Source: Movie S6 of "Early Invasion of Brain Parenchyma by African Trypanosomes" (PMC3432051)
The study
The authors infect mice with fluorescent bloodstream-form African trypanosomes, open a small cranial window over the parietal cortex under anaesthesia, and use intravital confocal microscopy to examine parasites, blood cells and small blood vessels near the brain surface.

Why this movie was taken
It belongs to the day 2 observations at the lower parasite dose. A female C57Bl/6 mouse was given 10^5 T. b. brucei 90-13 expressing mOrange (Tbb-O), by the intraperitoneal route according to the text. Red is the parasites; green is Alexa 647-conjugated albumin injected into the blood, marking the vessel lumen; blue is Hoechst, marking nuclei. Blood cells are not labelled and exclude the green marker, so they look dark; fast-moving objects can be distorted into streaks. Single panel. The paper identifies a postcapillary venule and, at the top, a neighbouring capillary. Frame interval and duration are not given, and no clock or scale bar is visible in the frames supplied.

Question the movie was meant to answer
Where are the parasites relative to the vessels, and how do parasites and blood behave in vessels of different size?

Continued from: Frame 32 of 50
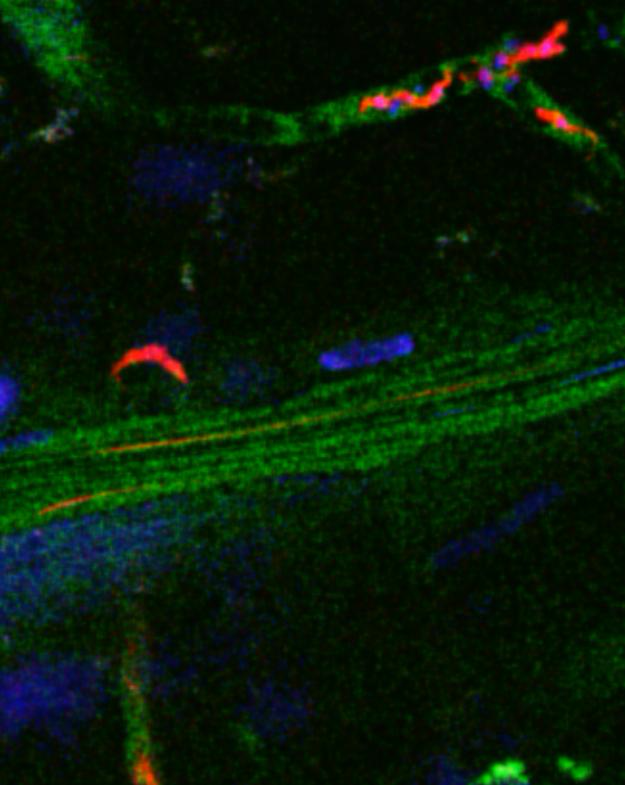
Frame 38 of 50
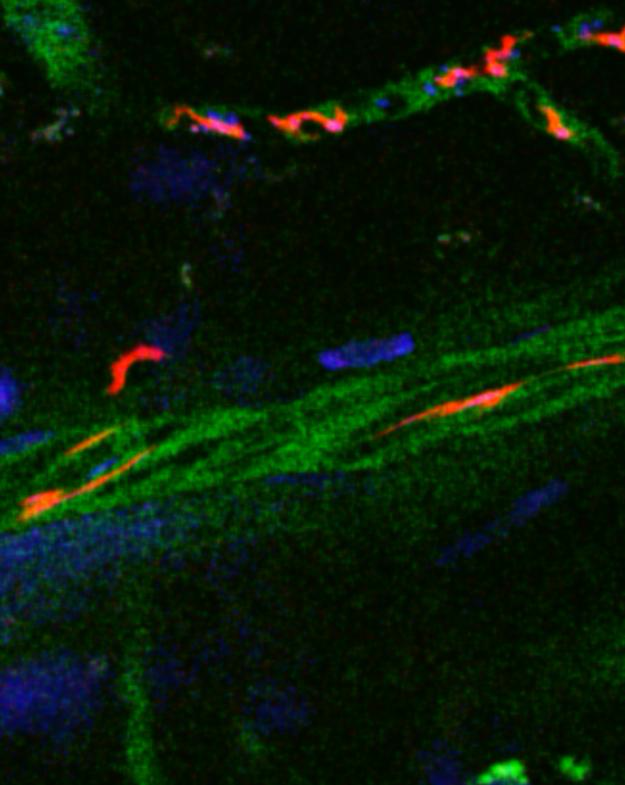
The parasite outside the albumin column reshapes itself while blood beside it goes through fast and slow phases. One limb of its arch disappears early, the other stays bent toward the venule for several frames, and it now kinks into an S beside fixed nuclei. The shape changes do not follow the flow, so flagellar bending probably drives them, with some tilt out of focus; it still has not clearly migrated.

Venule blood stays fast, slows to short oblique gaps, quickens enough to draw parasites into long lines, then slows again, leaving compact parasites at the left. Repeated swings still favour pulsatility.

The capillary has fast phases too. In frame 34 several parasites and blood-cell gaps are drawn into parallel oblique lines across its lumen, where parasites usually keep kinked bodies. They lean the opposite way to the streaks in the venule, as expected if the two vessels run in opposite directions. Groups are replaced from frame to frame, so their positions do not show which direction is which. The side-branch parasite hooks and straightens in place, yet albumin lies around and beyond it, so if lodged it does not fully plug the lumen.

The thin vessel below has lost its parasite but retains variable albumin.

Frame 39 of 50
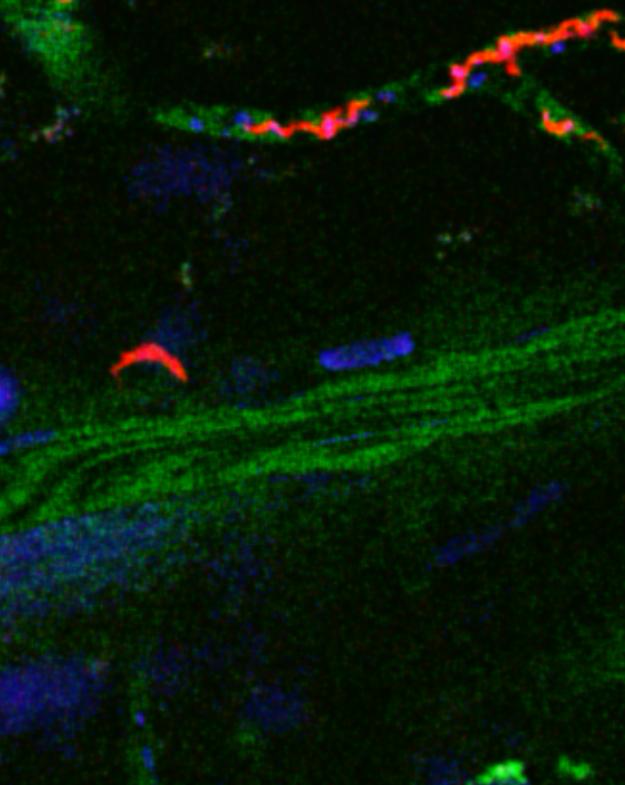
Venule flow speeds up again and sweeps its visible parasites away: the compact and drawn-out cells are gone, and blood cells leave long streaks. Faint Hoechst lines without mOrange run among them, so some fast-moving DNA-containing cells are probably dim parasites or are not registered in the mOrange channel. The streaks steepen toward the left, perhaps as flow slows late in the scan.

In the capillary, parasites join almost end to end through and beyond the branch, their zigzag bodies carrying repeated spots of DNA. A narrow lumen would force such single file. Another train lies to the left, so parasites now occupy much of the visible length. The side-branch parasite coils in place. Two Hoechst dots without mOrange appear in the thin vessel below, so these unidentified bodies circulate there too.

The parasite outside the albumin column unfolds its S into an arch, its far limb dropping toward the venule beside fixed nuclei. It shows vigorous flexing and a slightly shifted outline, but no clear migration.

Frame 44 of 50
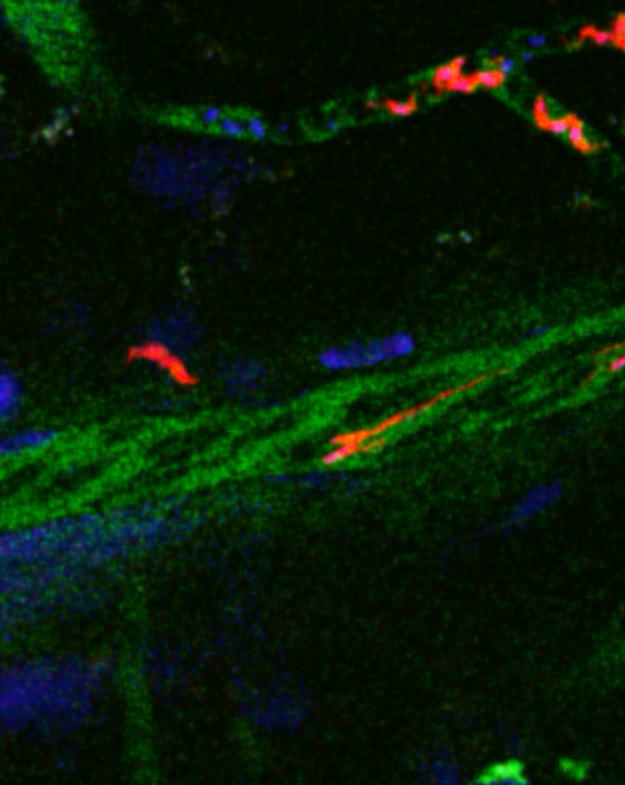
A nucleated blood cell gives a clue to direction in the capillary without settling it. A large Hoechst-stained nucleus, probably a leukocyte's, appears at the branch beside tightly packed parasites, one of similar size lies in the left stretch in the next frame, and then none is seen. If this is one cell, capillary blood moves left from the branch; two cells carried the other way are not excluded. Cells here lean oppositely to those in the venule, so leftward capillary flow would imply that venule blood runs right and that the scan direction I assumed is reversed. Fewer parasites and more plasma follow, before new parasites crowd the branch again.

In the side branch, parasite signal joins the main train, roughly doubles, coils and then lengthens around several DNA spots. A second cell has probably entered beside the one already held there.

Venule blood stays fast, drawing parasites into lines, then slows to oblique gaps. One parasite has a thick, DNA-containing lower end and a long tail, as a change of speed during the scan would produce.

The parasite outside the albumin column lifts one limb of its arch and becomes wavy beside fixed nuclei, flexing without clear migration.

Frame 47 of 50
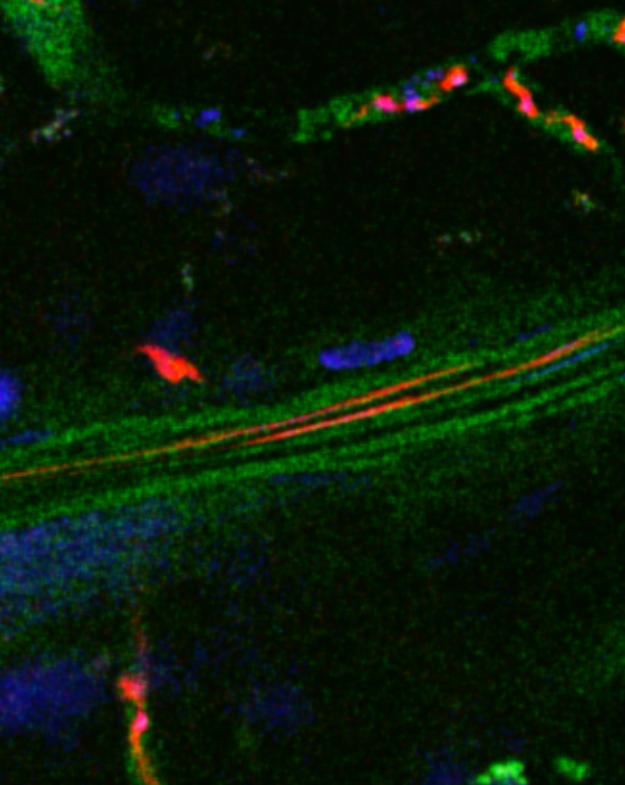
The parasite outside the albumin column folds from a wavy rod into a short, thick wedge while venule blood speeds up, slows and speeds up again. Neighbouring nuclei stay fixed and the change is gradual, so flagellar bending probably drives it, with some tilt through focus possible. It still has not clearly migrated.

In the capillary, a train packs the branch and the stretch beyond it, and then parasites lie left of the branch with plasma at the branch itself. Parasites and plasma thus continue to pass in bunches. The side branch now holds two mOrange bodies end to end, each with stained DNA, as expected if a second cell joined the one held earlier; both persist while the main path turns over.

Below the venule, albumin brightens in the thin vessel before a parasite signal with two DNA spots appears, either two cells or one dividing. It largely keeps its body shape, suggesting slow flow, whereas fast venule blood draws parasites into long parallel lines, another sign that vessel size and flow set how parasites travel.

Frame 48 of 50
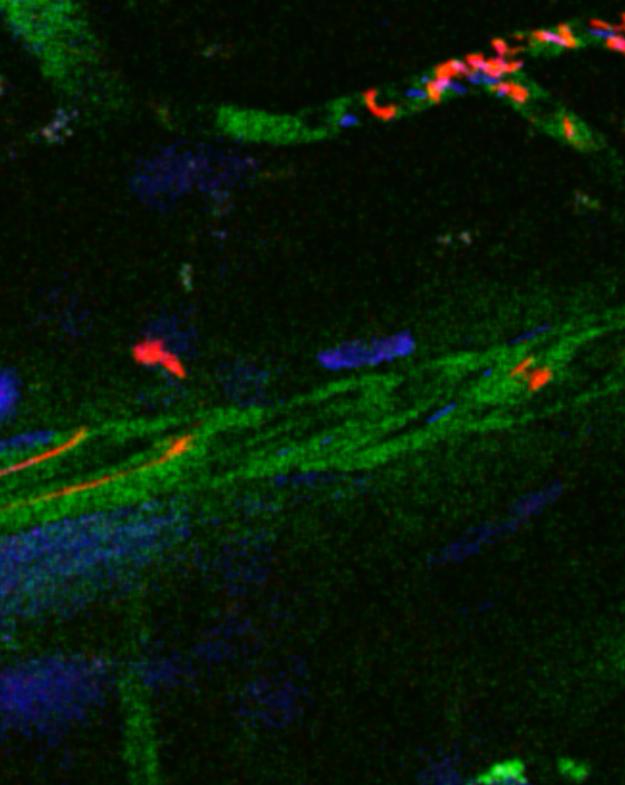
Venule blood passes through a slow phase and quickens again within this one frame. At the right, two parasites keep compact bodies among the short, braided gaps left by blood cells; at the left, two others have thick upper ends drawn into long tails. If scanning runs top to bottom, each was caught as it accelerated leftward, the reverse of the slowing pattern noted earlier. Parasites and blood cells again change together, favouring pulsatile flow over adhesion.

In the capillary, a cell-free plug of plasma fills the left stretch, next to a curled parasite and a dense crowd reaching through the branch, so plasma and parasites still pass in bunches. In the side branch, one body now lies near the branch mouth and the other is reduced to a small patch farther in, with albumin around both, so they do not seal that lumen.

The thin vessel below has lost its parasites and refilled with albumin, so their stay was brief.

The parasite outside the albumin column thickens at its far end and draws in its venule-facing end, flexing without clear migration.

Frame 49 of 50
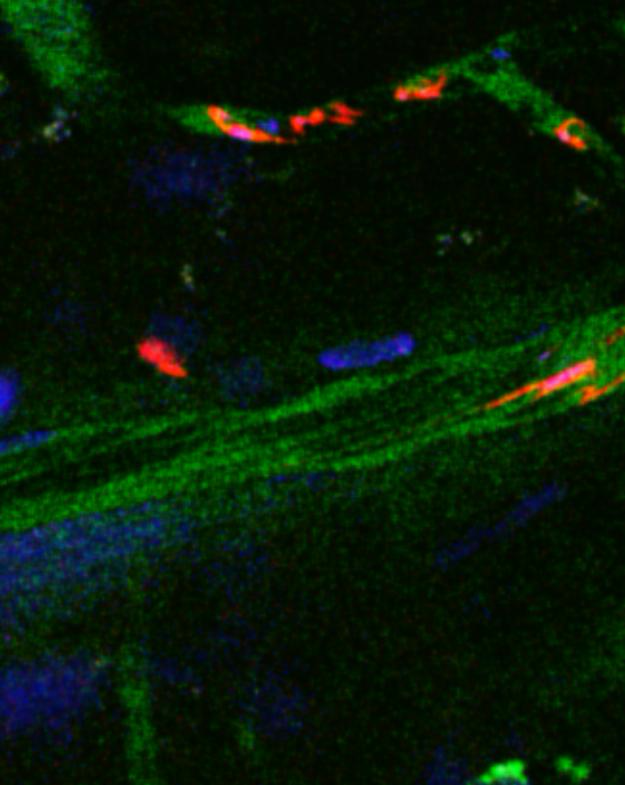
The dense parasite crowd in the capillary is no longer at the branch. Small groups now lie spaced along the left stretch, one elongated cell with stained DNA at its far end, while albumin-rich plasma fills the branch. Individual cells cannot be matched, so these may be the former crowd thinned out or a new group. Most Hoechst dots without mOrange have cleared too.

In the side branch, only the lower parasite remains, coiled into a ring around its DNA. The upper body has gone after sharing the branch for several frames while the main path turned over, so it was probably held for a time and then rejoined the main stream. Albumin around the remaining cell shows it does not seal the lumen.

Venule flow is fast again: blood cells leave long streaks, and a parasite at the right has a thick, DNA-containing end and a thin leftward tail, again suggesting acceleration if the scan ran top to bottom.

The parasite outside the albumin column contracts into a shorter wedge beside fixed nuclei, by flexing or tilting through focus, without clear migration.

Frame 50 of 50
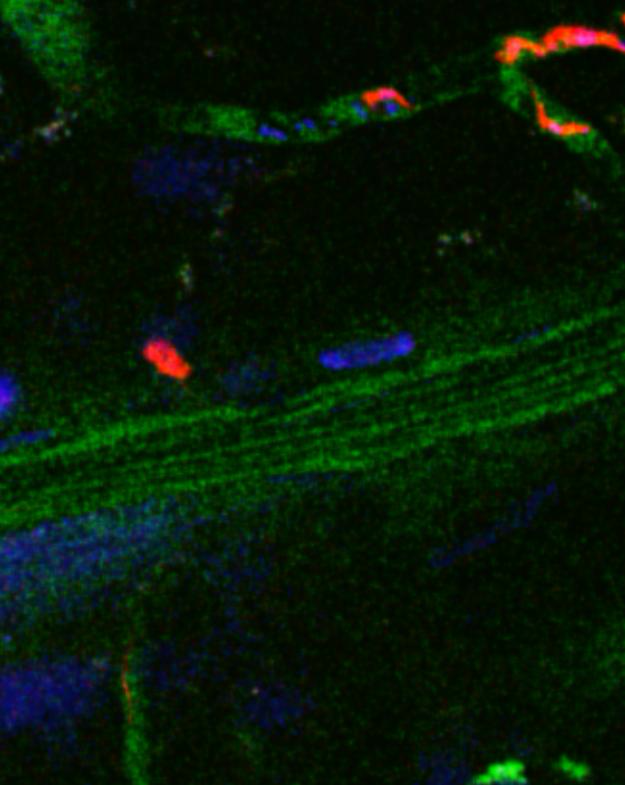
The capillary exchanges one group of parasites for the next. The spaced groups have left its left stretch, where a single arched parasite now travels with albumin and several Hoechst dots lacking mOrange, while another train with stained DNA occupies the vessel from the branch outward. Passage in bunches is clear; its direction is not. The side-branch parasite uncoils from its ring and extends a thin end toward the branch. Parasite signal has stayed in this short stretch almost throughout while the main path turned over repeatedly, which fits retention of a motile cell, though replacement is possible.

Venule flow is fast throughout this frame: straight blood-cell streaks run its whole length, and the previous parasites have been swept away. A thin mOrange line returns to the small vessel below, probably a passing parasite.

The parasite outside the albumin column keeps its short wedge, little changed beside fixed nuclei. Across the movie it flexed independently of flow without clearly migrating, ending close to where it began. This supports an extravascular position by day 2, but no wall crossing was seen, and one plane cannot separate perivascular space from parenchyma.

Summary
Blood carries the trypanosomes through vessels of different size, and vessel size and flow set how they travel. No clock is shown, so times are frame numbers; companion movies with clocks run at 1.63 s per frame. In the venule, fast blood draws parasites and unlabelled blood cells into streaks (frames 1, 14, 50). During slow phases (5–6, 19–20, 26, 29) both regain more compact outlines. These repeated swings, often complete within one frame, fit pulsatile flow better than adhesion, but the rhythm cannot be measured. In the capillary, parasites mostly keep kinked bodies and pass in bunches, often single file (26, 39), alternating with plasma; fast moments draw them out too (34). The lumen's contents are largely replaced between frames. Cells lean oppositely in the two vessels, so these probably flow in opposite directions; which way each runs is unresolved, although a nucleated cell (41–42) hints at capillary flow away from the branch. The side branch held a parasite almost throughout, probably joined by a second (41–47). A thin vessel below the venule received parasites intermittently. One parasite outside the albumin column switched between arched poses (1, 19, 31), kinked into an S (38) and folded into a short wedge (47–50) beside fixed nuclei, without clearly migrating.

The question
The movie answers the question partly. Most visible parasites are inside perfused vessels. Vessel-size behaviour is clear: venule parasites streak with blood cells (frames 14, 50), whereas capillary parasites usually keep their shape, crowd and travel slowly enough to be recognised (26, 39). One parasite lies outside the venule's albumin column throughout, bending independently of flow and ending about an eighth of its visible length from where it began (1, 22, 38, 39, 50). This supports an extravascular, living parasite by day 2. The movie does not show it crossing the wall, and one optical plane cannot separate meninges, perivascular space and parenchyma or fully exclude an unperfused vessel. The distinction matters: imaging through an unopened skull found extravascular trypanosomes in the meninges, usually from about day 11, but only intravascular ones in the superficial parenchyma (PMC4400075). One field cannot say how common this is.

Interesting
First, the extravascular parasite shows no distinct Hoechst-stained DNA in any frame, its signal peaking at well under half that typical of capillary parasites and overlapping a dim host nucleus. A barrier to the dye is possible, but nearby host nuclei are stained, and a companion movie shows stained DNA in an extravascular parasite, so a nucleus out of focus is at least as likely. Confidence is low to moderate; z-stacks, a genetically encoded nuclear marker and wall labelling would test this.

Second, small Hoechst dots without mOrange circulate in the capillary (14, 39, 50) and thin vessel (39). They could be parasites with weak reporter expression, channel misalignment or other DNA-containing particles. Their movement is clear, their identity uncertain; simultaneous channels, a trypanosome surface stain and uninfected controls would help.

Third, the side branch retains parasite signal in nearly every frame while the main path turns over, with albumin around it (14, 26, 39, 50). Motile cells may be held without sealing the lumen, for more than a minute if this movie matches its companions' frame interval, though replacement is possible. Confidence is moderate; faster imaging with sparse, differently labelled parasites and red-cell tracking would test this.

